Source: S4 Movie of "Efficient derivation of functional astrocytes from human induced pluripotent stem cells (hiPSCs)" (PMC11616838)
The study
The authors differentiate neural progenitor cells, made from two human iPSC lines of healthy female donors (BIOT.009 and BIOT.021), into astrocytes in 42 days: 21 days in induction medium with 2% serum, then 21 days in serum-free maturation medium with CNTF. They test marker expression, gene expression, cytokine secretion and calcium activity.

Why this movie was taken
It is part of the functional testing of the cells. It shows a live culture of BIOT.021-derived astrocytes (Day 42) on an automated widefield-type imager, 20x objective, FITC filter. Cells are loaded with the calcium indicator Fluo-4 (green, brighter when intracellular calcium rises) in the presence of probenecid, which limits dye loss. No stimulus is described for these recordings. Single panel, one image per second for 5 min (301 frames). No clock or scale bar is visible in the two frames supplied, and the scale is not stated.

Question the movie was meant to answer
Does intracellular calcium change over time in these unstimulated cells, and if so, in which cells, how often and with what spatial pattern?

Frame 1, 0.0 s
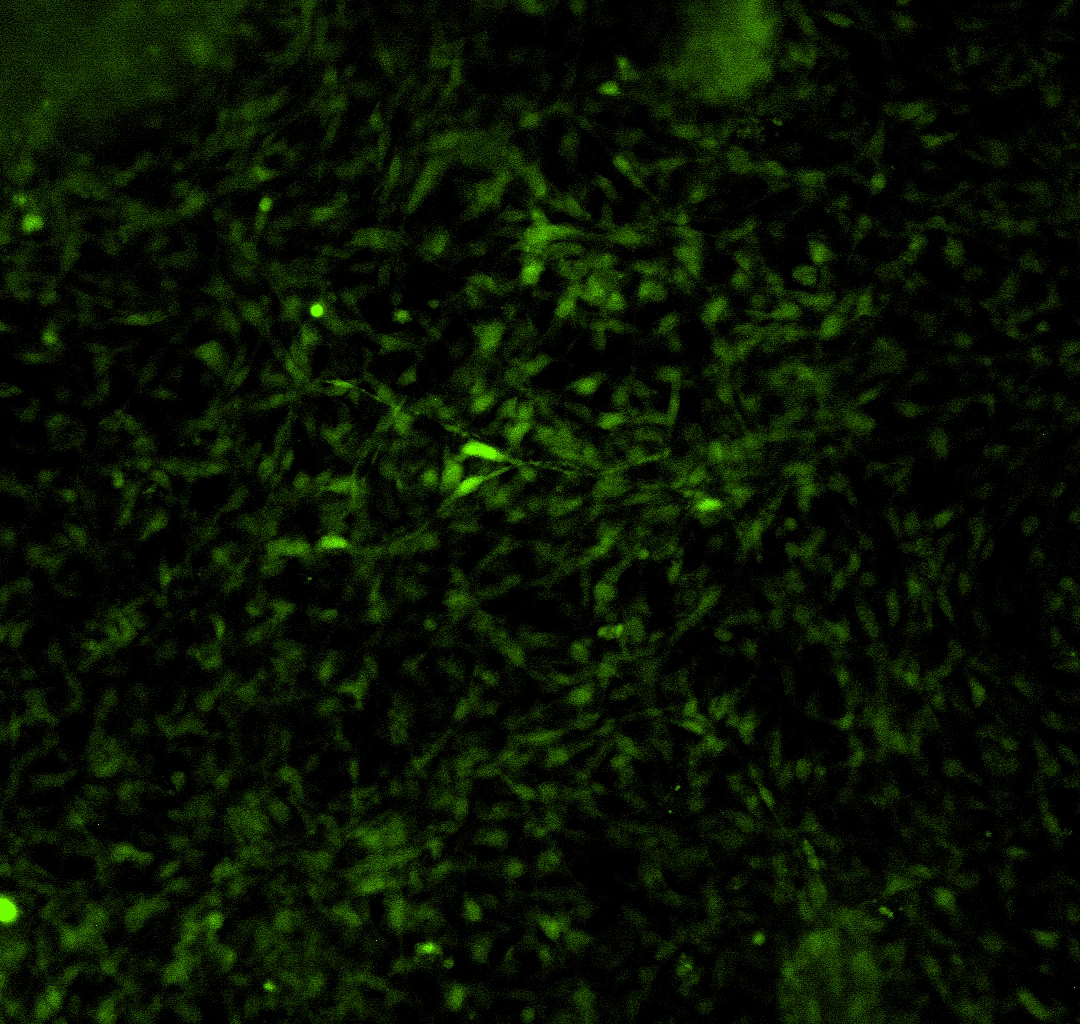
These astrocytes, made from human iPSCs, form a crowded, nearly continuous sheet at Day 42, with mostly small polygonal or spindle-shaped bodies and, here and there, long thin processes running across their neighbours. In astrocytes generally, pumps in the plasma membrane and endoplasmic reticulum hold cytosolic calcium near 100 nM. A transient begins when IP3 receptors release stored calcium, often downstream of receptors for ATP or glutamate, or when calcium enters through membrane channels; the pumps then clear it over seconds to tens of seconds. IP3 passing through gap junctions, or released ATP, can recruit neighbours. With no stimulus described, the recording asks whether these cells generate such events on their own, and whether they fire singly or together.

At this moment most cells show dim, fairly even Fluo-4 signal, consistent with low resting calcium. A few stand out, notably two neighbouring elongated cells near the centre of the close-up, whose tapering processes converge. They may be caught in a calcium rise, but Fluo-4 is not ratiometric, so heavier dye loading or a thicker cell body would look the same; only change over time can decide. The compact, very bright round bodies are probably rounded or dying cells, and the hazy patches probably out-of-focus cell clumps.

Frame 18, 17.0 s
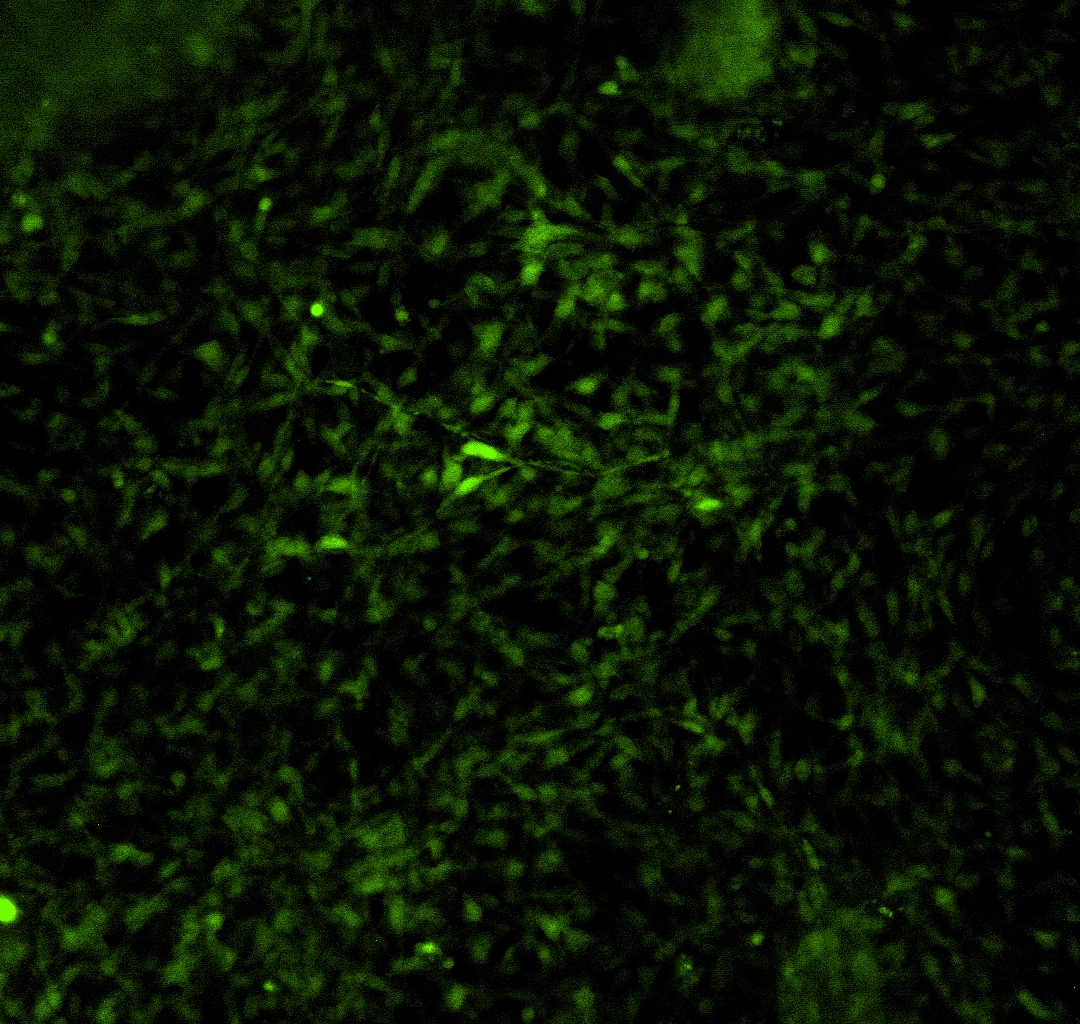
Most of these astrocytes stay close to resting calcium over these 17 s: the sheet keeps nearly the same pattern of Fluo-4 signal, and no wave or synchronous rise crosses it. The two elongated cells with converging processes remain steadily bright. This weakens the idea of a passing transient and favours heavy dye loading or thick cell bodies, although sustained high calcium cannot be excluded and the upper cell is so close to the top of the recorded range that a further rise could be hidden.

Two cells fire on their own. A small rounded cell in the crowded lower part of the sheet roughly doubles its signal between about 13 and 16 s and is still high at 17 s, while its neighbours show no matching rise. A crescent-shaped cell just above the two short bright cells flashes at 15 s and has lost most of that rise by 17 s. The first could be store release through IP3 receptors, with its decay still to come. A flash of about 3 s is brief for store release in an astrocyte and may mean channel-mediated entry. A small compact pair of bodies below the bright cells fades slightly, which could be clearance, dye loss or bleaching.

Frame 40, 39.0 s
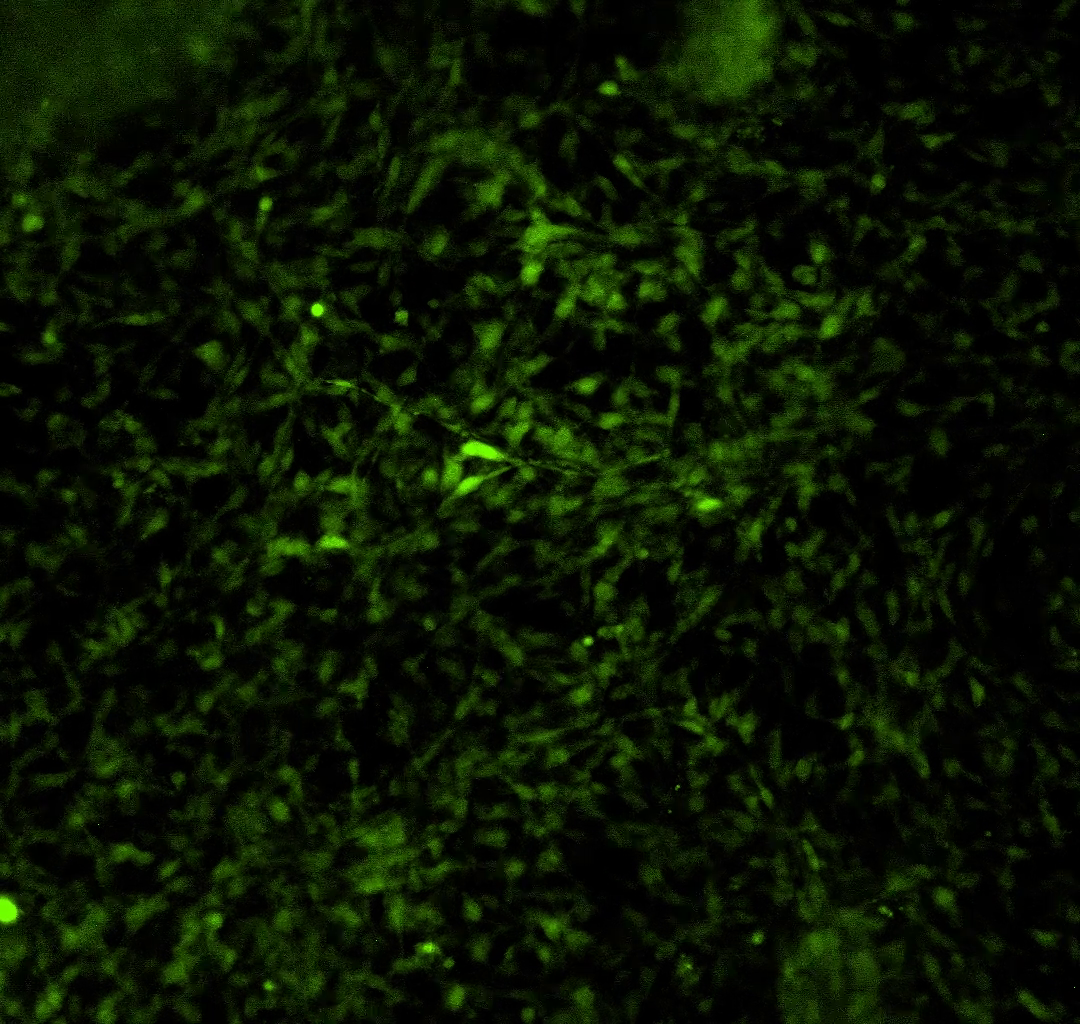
A broad, hazy area beyond the tips of the bright pair's processes gives a complete calcium transient: its Fluo-4 signal about doubles between 20 and 25 s, drops quickly to a shoulder at about 31 to 34 s and is nearly back to rest by 39 s. The whole outline brightens together around a darker, nucleus-sized spot, so this is probably one flat, spread cell. A fast peak followed by a shoulder fits store release, perhaps prolonged by further release or calcium entry, and then pump clearance. Several other scattered cells rise and fall more weakly, without a spreading wave or shared rise. The two elongated cells stay bright.

One small, compact body below the centre of the sheet behaves differently. Barely distinguishable at 26 s, it brightens several-fold by about 32 s and stays bright at 39 s, at a fixed position and size while the cells around it keep the same focus. Movement into focus is therefore unlikely. Its small size and lasting signal suggest a rounded, damaged cell or fragment flooding with calcium, and it has not recruited its neighbours.

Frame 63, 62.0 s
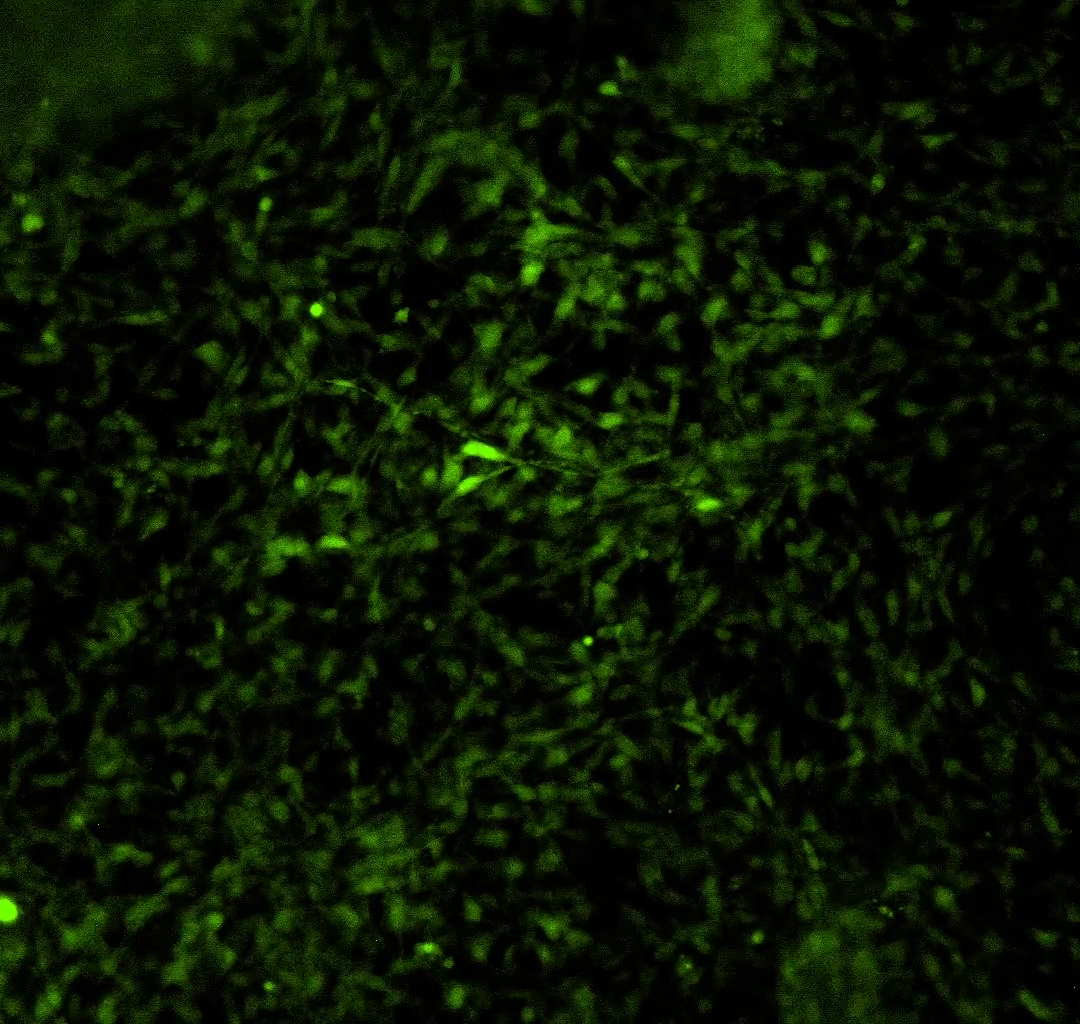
Several astrocytes change calcium on their own while the sheet around them stays near rest. One lies just past the point where the bright pair's processes converge: its Fluo-4 signal has been climbing since about 20 s, roughly doubles, peaks near 51 s and is falling by 62 s. Another, just above and to one side of the two short bright cells, follows almost the same slow course, peaking near 54 s, and at least six others peak between 42 and 54 s in distant parts of the sheet. Rises and falls lasting about half a minute fit IP3-receptor store release that builds gradually before the pumps overtake it. Cells between the active ones do not rise in order, so any IP3 or ATP passed on is not enough to recruit them.

A rounded cell in the crowded lower part of the sheet loses much of its signal by 62 s, faster than dye loss should act, so pump clearance is likelier. The small compact body that appeared by 32 s remains bright, favouring lasting calcium overload in a damaged cell or fragment over a brief transient.

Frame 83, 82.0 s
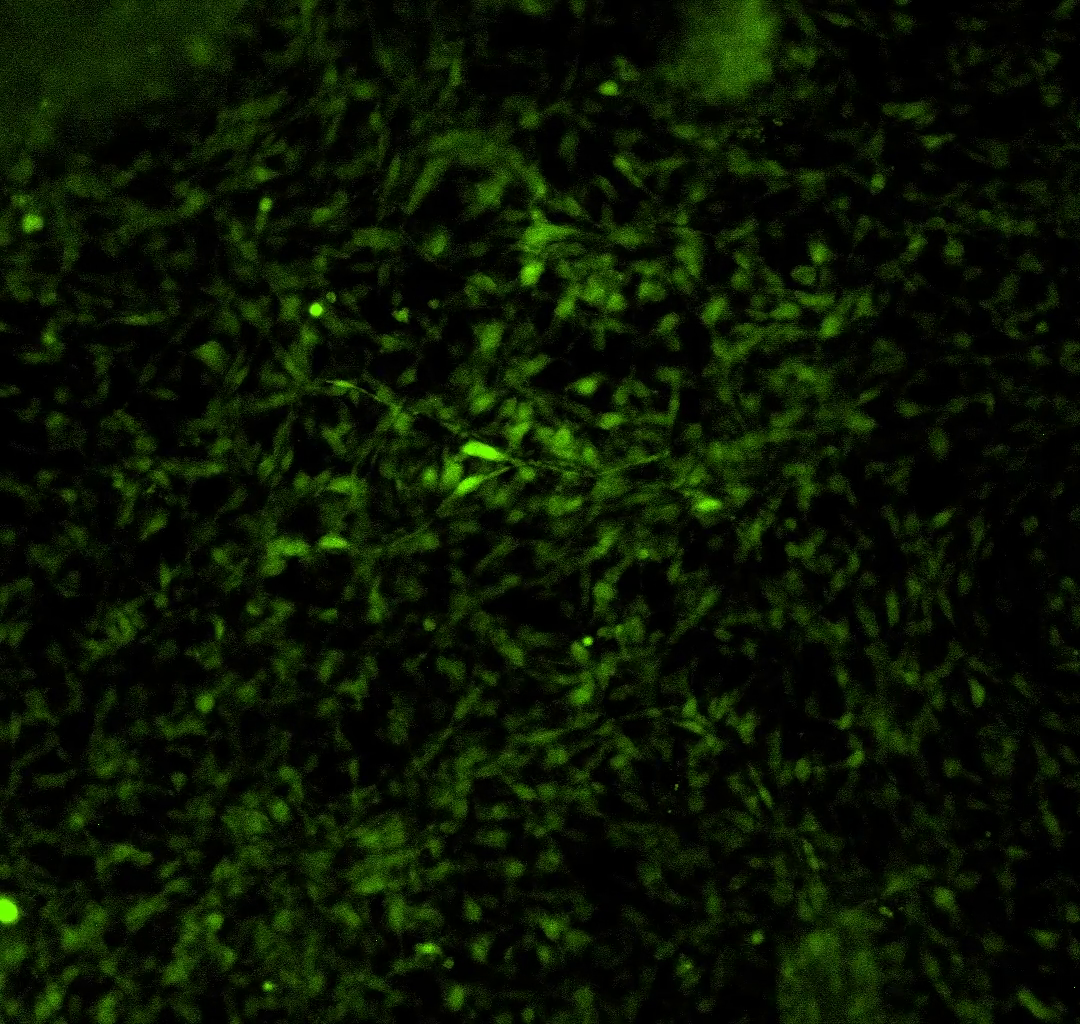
One astrocyte now gives the largest spontaneous calcium transient so far. A rounded cell in the sheet, below and to one side of the bright elongated pair, begins to rise at about 68 s, peaks around 75 s at roughly three times its resting signal and is fading at 79 and 82 s, still above where it began. It stays in place while nearby cells hold steady, so focus drift is unlikely, and dye loss cannot explain the rise. A rise over a few seconds with a slower fall fits IP3-receptor store release followed by clearance through SERCA and plasma-membrane pumps, though brief calcium entry could look the same.

It is not alone. A cell well below the bright pair, next to the compact body, peaks at 76 s, and the broad hazy cell beyond the tips of the pair's processes fires again at about 67 s, some 42 s after its first transient. That makes it the first cell seen to repeat, so something in the cell resets and refires, probably store refilling followed by renewed IP3-receptor opening. The active cells are far apart and those between them do not rise in sequence, so their near-coincidence is probably chance rather than a wave.

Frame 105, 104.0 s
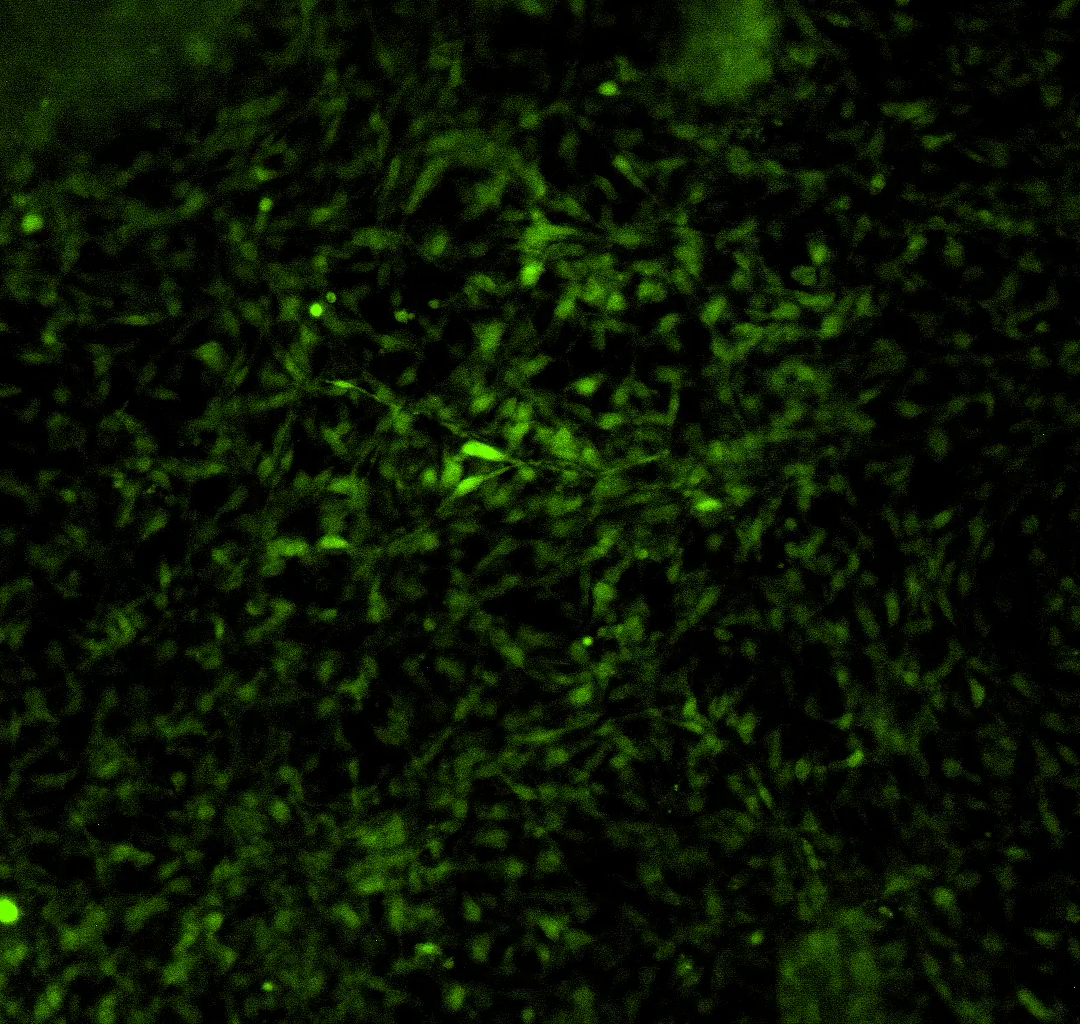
The rounded astrocyte that fired near 75 s finishes clearing its calcium. Its Fluo-4 signal is down to about half of the rise at 80 to 82 s, then sinks over the next 15 to 20 s to about its starting level by 100 to 104 s. The whole event lasts about 30 s, with recovery slower than onset. SERCA and plasma-membrane pumps probably drive this clearance. Dye loss is a poor explanation, because cells nearby dim far less over the same seconds. The cell does not fire again in this interval, and its neighbours show no delayed rise.

Other cells are busy meanwhile. The cell just past the convergence of the bright pair's processes, which peaked near 51 s, rises a second time and peaks near 93 s. Scattered cells across the sheet also pass through single rises, among them one near each side of the field at about 89 to 97 s. They do not fire in any spatial order, so activity remains asynchronous. The elongated pair holds its signal, again favouring heavy loading or thick cell bodies.

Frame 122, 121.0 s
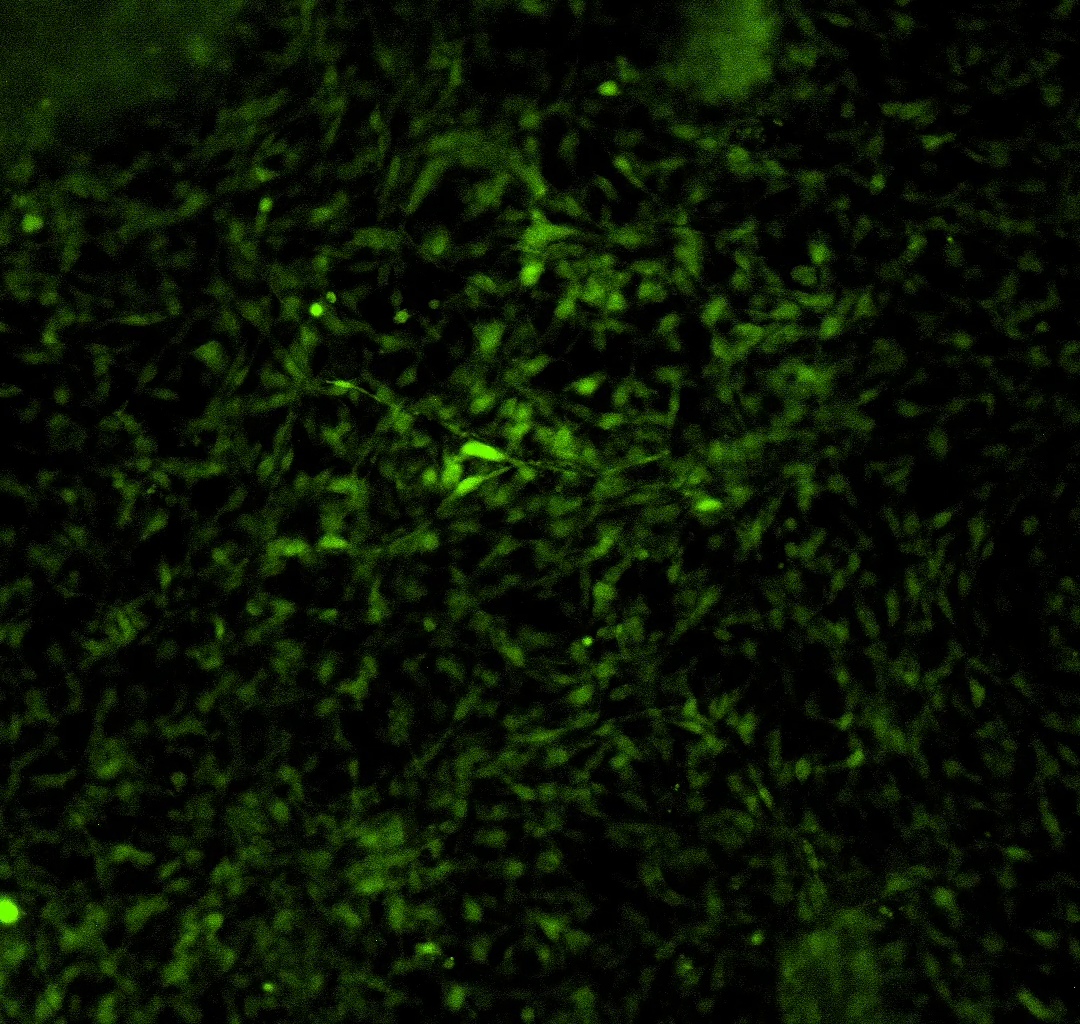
Most of these astrocytes sit near resting calcium, with leak into the cytosol presumably balanced by SERCA and plasma-membrane pumps, but scattered cells keep firing from 104 to 121 s. Two in the upper part of the sheet, above and beyond the bright pair, peak at about 117 and 120 s after slow climbs of more than 10 s. The cell just above the two short bright cells, which had risen and fallen around 44 s, is climbing again. In the last few seconds the broad hazy cell beyond the tips of the pair's processes begins its third rise. A repeat about every 50 s in the same cell points to an internal cycle of store release and refilling rather than to random disturbance.

No group of neighbours brightens together or in sequence. The two elongated cells with converging processes still hold their signal. Without a stimulus, IP3 production in the silent cells may simply stay below the threshold for store release, and small or process-confined events could be missed in this crowded, out-of-focus background.

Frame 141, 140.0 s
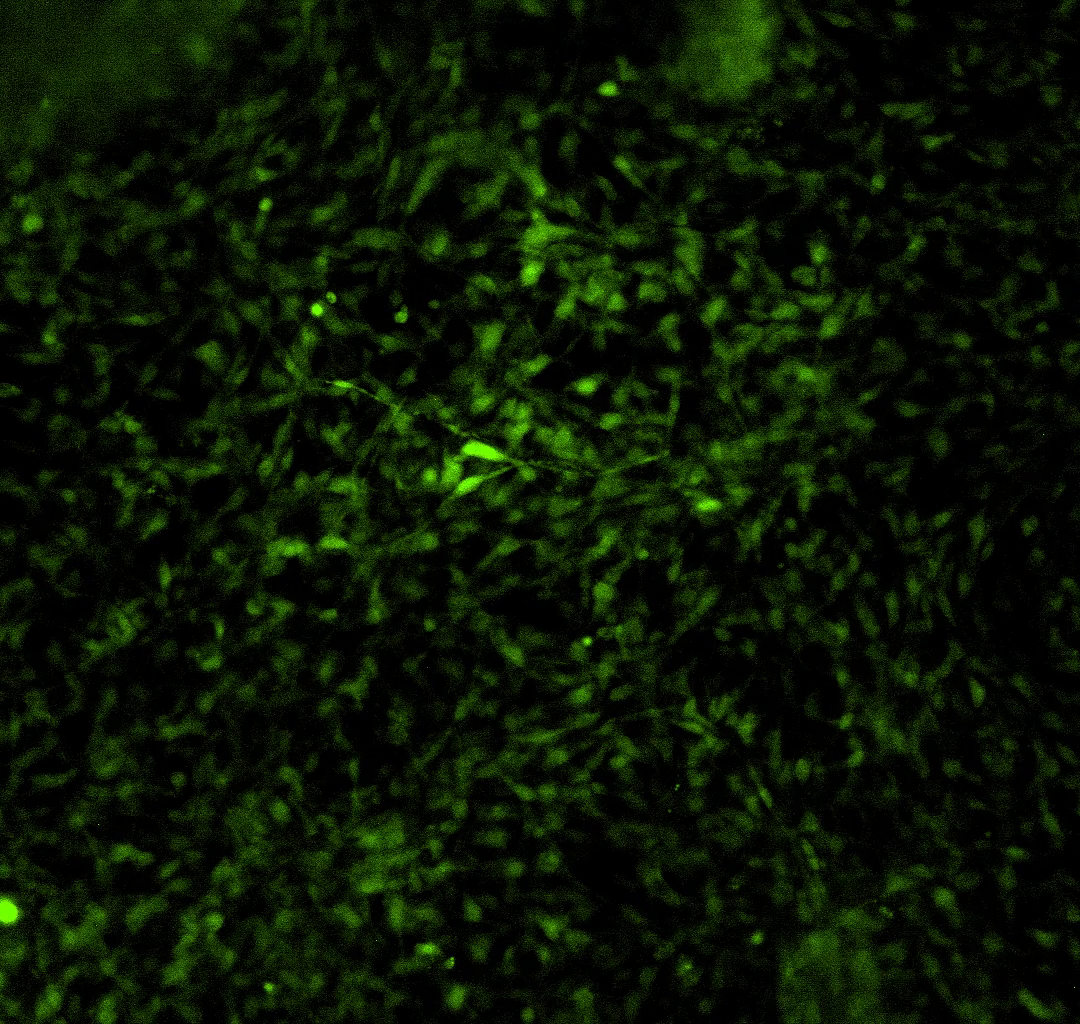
The broad hazy cell beyond the bright pair's processes completes a third calcium transient, peaking at about 122 to 123 s, dropping quickly and holding a long shoulder near 130 s before it clears. Its interval from the second is about 55 s, close to the 42 s before that, so this cell behaves as a spontaneous oscillator, probably cycling between store release and refilling.

The crescent-shaped cell just above the two short bright cells flashes again at about 130 to 132 s, as a close double peak, and is back at rest within about 6 s. Such quick recovery differs from the slow rises around it and may reflect brief calcium entry through membrane channels.

Beside the elongated pair, the cell wedged between their bodies brightens slowly to a maximum near 131 s and then dims. The small cell on its outer side follows modestly by about 140 s. IP3 or ATP could link them, but the changes are small and independent activity is as likely. The pair stays bright, and no wave crosses the sheet.

The compact body that appeared by 32 s dims gradually. Dye leaking from a damaged cell or fragment seems likelier than ordinary pump clearance.

